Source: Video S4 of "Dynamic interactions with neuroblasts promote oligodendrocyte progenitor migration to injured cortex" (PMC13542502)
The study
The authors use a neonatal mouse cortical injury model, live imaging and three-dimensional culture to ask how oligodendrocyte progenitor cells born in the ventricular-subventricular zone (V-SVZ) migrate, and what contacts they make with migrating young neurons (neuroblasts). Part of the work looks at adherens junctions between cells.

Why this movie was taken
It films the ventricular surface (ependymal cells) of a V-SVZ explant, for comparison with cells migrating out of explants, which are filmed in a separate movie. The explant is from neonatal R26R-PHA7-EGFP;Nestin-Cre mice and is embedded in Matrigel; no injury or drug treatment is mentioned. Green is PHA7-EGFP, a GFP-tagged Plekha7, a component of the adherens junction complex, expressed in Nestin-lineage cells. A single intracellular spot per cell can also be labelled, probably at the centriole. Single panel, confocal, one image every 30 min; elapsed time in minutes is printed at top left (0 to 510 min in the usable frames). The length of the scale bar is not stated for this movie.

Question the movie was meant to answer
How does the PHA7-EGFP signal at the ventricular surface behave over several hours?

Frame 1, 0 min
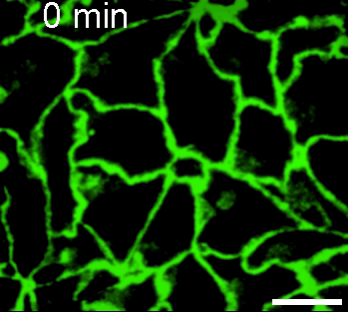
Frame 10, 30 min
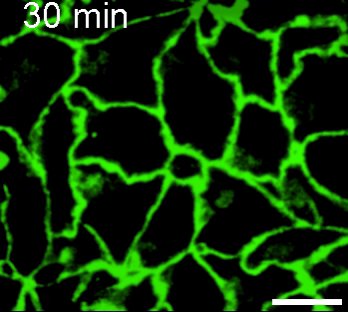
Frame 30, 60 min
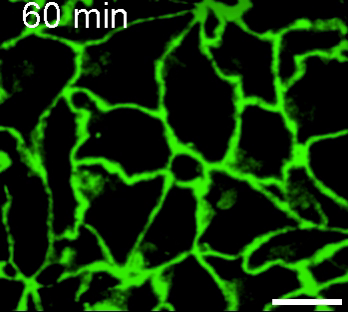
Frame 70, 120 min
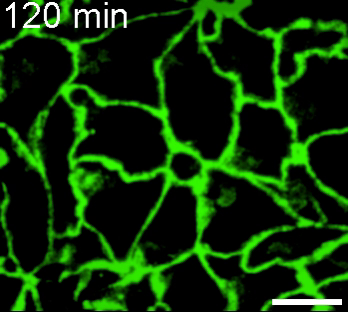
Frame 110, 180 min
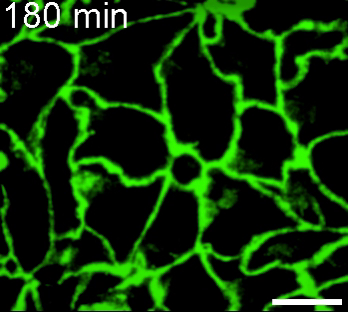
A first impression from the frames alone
The off-centre PHA7-EGFP patches seem to lie on the same side of most broad cells and hold that side for 8.5 h. Seen: most broad cells with a readable patch carry it toward the left part of the apical face (left, upper-left or lower-left), and none clearly changes side by 510 min. The notes described the patches but not their shared direction. Known: maturing ependymal cells displace their basal-body cluster toward one end of the apical surface, in a direction coordinated between neighbours. Inference: the reporter may label that cluster or a pool around it, and so may show planar polarity live. Main alternative: lateral walls tilted in one direction would also put haze on one side. The patch below and right of the central apex stands free of its border at several times, which argues against tilt for that cell at least.

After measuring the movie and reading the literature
Brain-lining cells keep spots on one side
In one film of the newborn mouse ventricle wall, a small speckled patch of a junction-protein reporter lies to the same side in all eight whole broad cells where it can be measured and in the six clearest stays there for 8.5 hours, as a cluster of cilia roots would, but what the patch is was not tested.

The ventricle wall of a newborn mouse is a sheet of broad, immature ependymal cells with small stem-cell endings between them. The film was made to show that Plekha7-GFP forms steady lines at their junctions. Inside many broad cells there is also a dim, speckled patch. The first reader proposed that these patches share a side and keep it.

What was not tested comes first: no basal-body marker, no side view, no tissue axis and no second explant exist here. Identity and polarity are therefore inference.

The position is real. Ten broad cells lie wholly in view; eight have a patch separable from the border, and in all eight it lies left of centre (R about 0.84, p about 0.001). Leaving out any one cell does not change this. It weakens to 8 of 10, p about 0.03, when the border shoulder is let in. Cells cut by the image edge are mixed, 7 of 11 left (p=0.12), and C29, B31 and B27 read right; their centroids are poor, but they give little independent support. The claim is therefore kept to the eight whole cells. The six clearest keep the patch left at all 18 time points; T6 and P4 are faint, dim C12 changes side, C10 reads right when readable. Patch texture is still recognisable after 8 h, so these are lasting structures 2.5 to 3.6 um across in the clear cells.

The authors used maximum projections, so tilt matters. Most borders away from patches have equal shoulders, two are slightly wider on the right and one on the left, while patch stretches show a large one-sided excess. Simple wall tilt is unlikely. A deeper organelle shifted by leaning cells is harder to dismiss; offset grows with cell size (rho 0.81, n=8), which fits cell-relative placing better, but needs a z-stack.

The reporter marks a centriole-like spot that survives calcium removal in migrating cells, and ependymal cells are known to carry their basal-body cluster to one end of the apical face in agreement with neighbours. A basal-body or pericentriolar cluster is the leading identity, at 50-55 percent; a polarised endosomal or Golgi pool would look alike.

Fig. S4B shows the same field with faint patches, unmarked and unmeasured. Fig. 5C could not be opened. Ependymal planar polarity is established; what is left as new is a possible live view of it with a junction reporter, in one explant. Staining this line for gamma-tubulin or centrin with orthogonal views would settle it.

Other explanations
1. Lateral walls tilted one way. For: images are maximum intensity projections; pooled haze is more frequent on the right of borders (0.25 vs 0.11). Against: most near-vertical borders without patches are symmetrical (10-percent widths left/right 5.5/5.3, 5.7/5.3, 5.5/5.4, 4.2/4.2 px), C12/T6 is wider on the left (8.3/6.6), C18/C20 and C19/C10 slightly wider on the right (4.8/5.6, 6.9/7.8); the same measurement clearly finds patch sides (5.8/10.6, 8.1/12.2). The C18 patch stands clear of the border apart from a faint stalk (a check picture). About 5 percent.
2. Parallax: a deeper organelle or reporter pool projected sideways by leaning cells or sheet. For: maximum projections; horizontal offset fairly constant, -2.8 +/- 1.1 um. Against: vertical offset varies +/-2.2 um; offset scales with cell size. Not excluded without z. About 20 percent.
3. Polarised non-centriolar pool (endosome, Golgi, apical microtubule foci): same direction and stability expected. About 20 percent.
4. Chance among few adjoining cells. Edge cells mixed (7/11). About 15 percent.
5. Noise, codec or splice: rejected; texture is cell-specific over 18 images.
The shares for 1-4 overlap and are not meant to sum with the favoured reading.

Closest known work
Nearest, opened: PMC6281643, ependymal translational polarity in fixed wholemounts; vectors from cell centre to basal-body cluster, clusters coordinately displaced to the anterior apical side. Same: off-centre clusters, neighbours agree. Differs: fixed, gamma-tubulin, P15-P21 ependyma (P1 radial glia have single basal bodies), known axis. Left as new: only that a Plekha7 junction reporter shows an off-centre patch live, and that it holds its side for 8.5 h in 8 cells of one explant (6 of them clear throughout).
Opened: PMC11393834, review of centriole translational polarity. PMC2924883 and PMC10184829, PLEKHA7 at adherens junctions and its CAMSAP3 link; passages read report no apical patch in ependyma. PMC9643470, focal-adhesion proteins at basal bodies of frog multiciliated cells.
Abstract only: PMC12155070, plakophilin 3 at the rootlet, and PMC10933483, live tracheal basal-body arrays. Hirota 2010, cited in PMC6281643, not opened.

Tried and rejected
Pooled border-haze asymmetry mixed patches and ridge-position error; replaced by peak-centred profiles. A 7 px rim admits border shoulder and gives doubtful vectors for C10, C12 and small cells; its weaker results are reported. Extension to edge cells did not add significant support on its own. C17/R21 segmented badly. Two final searches were refused because the allowance was spent, so absence from print is not fully tested.

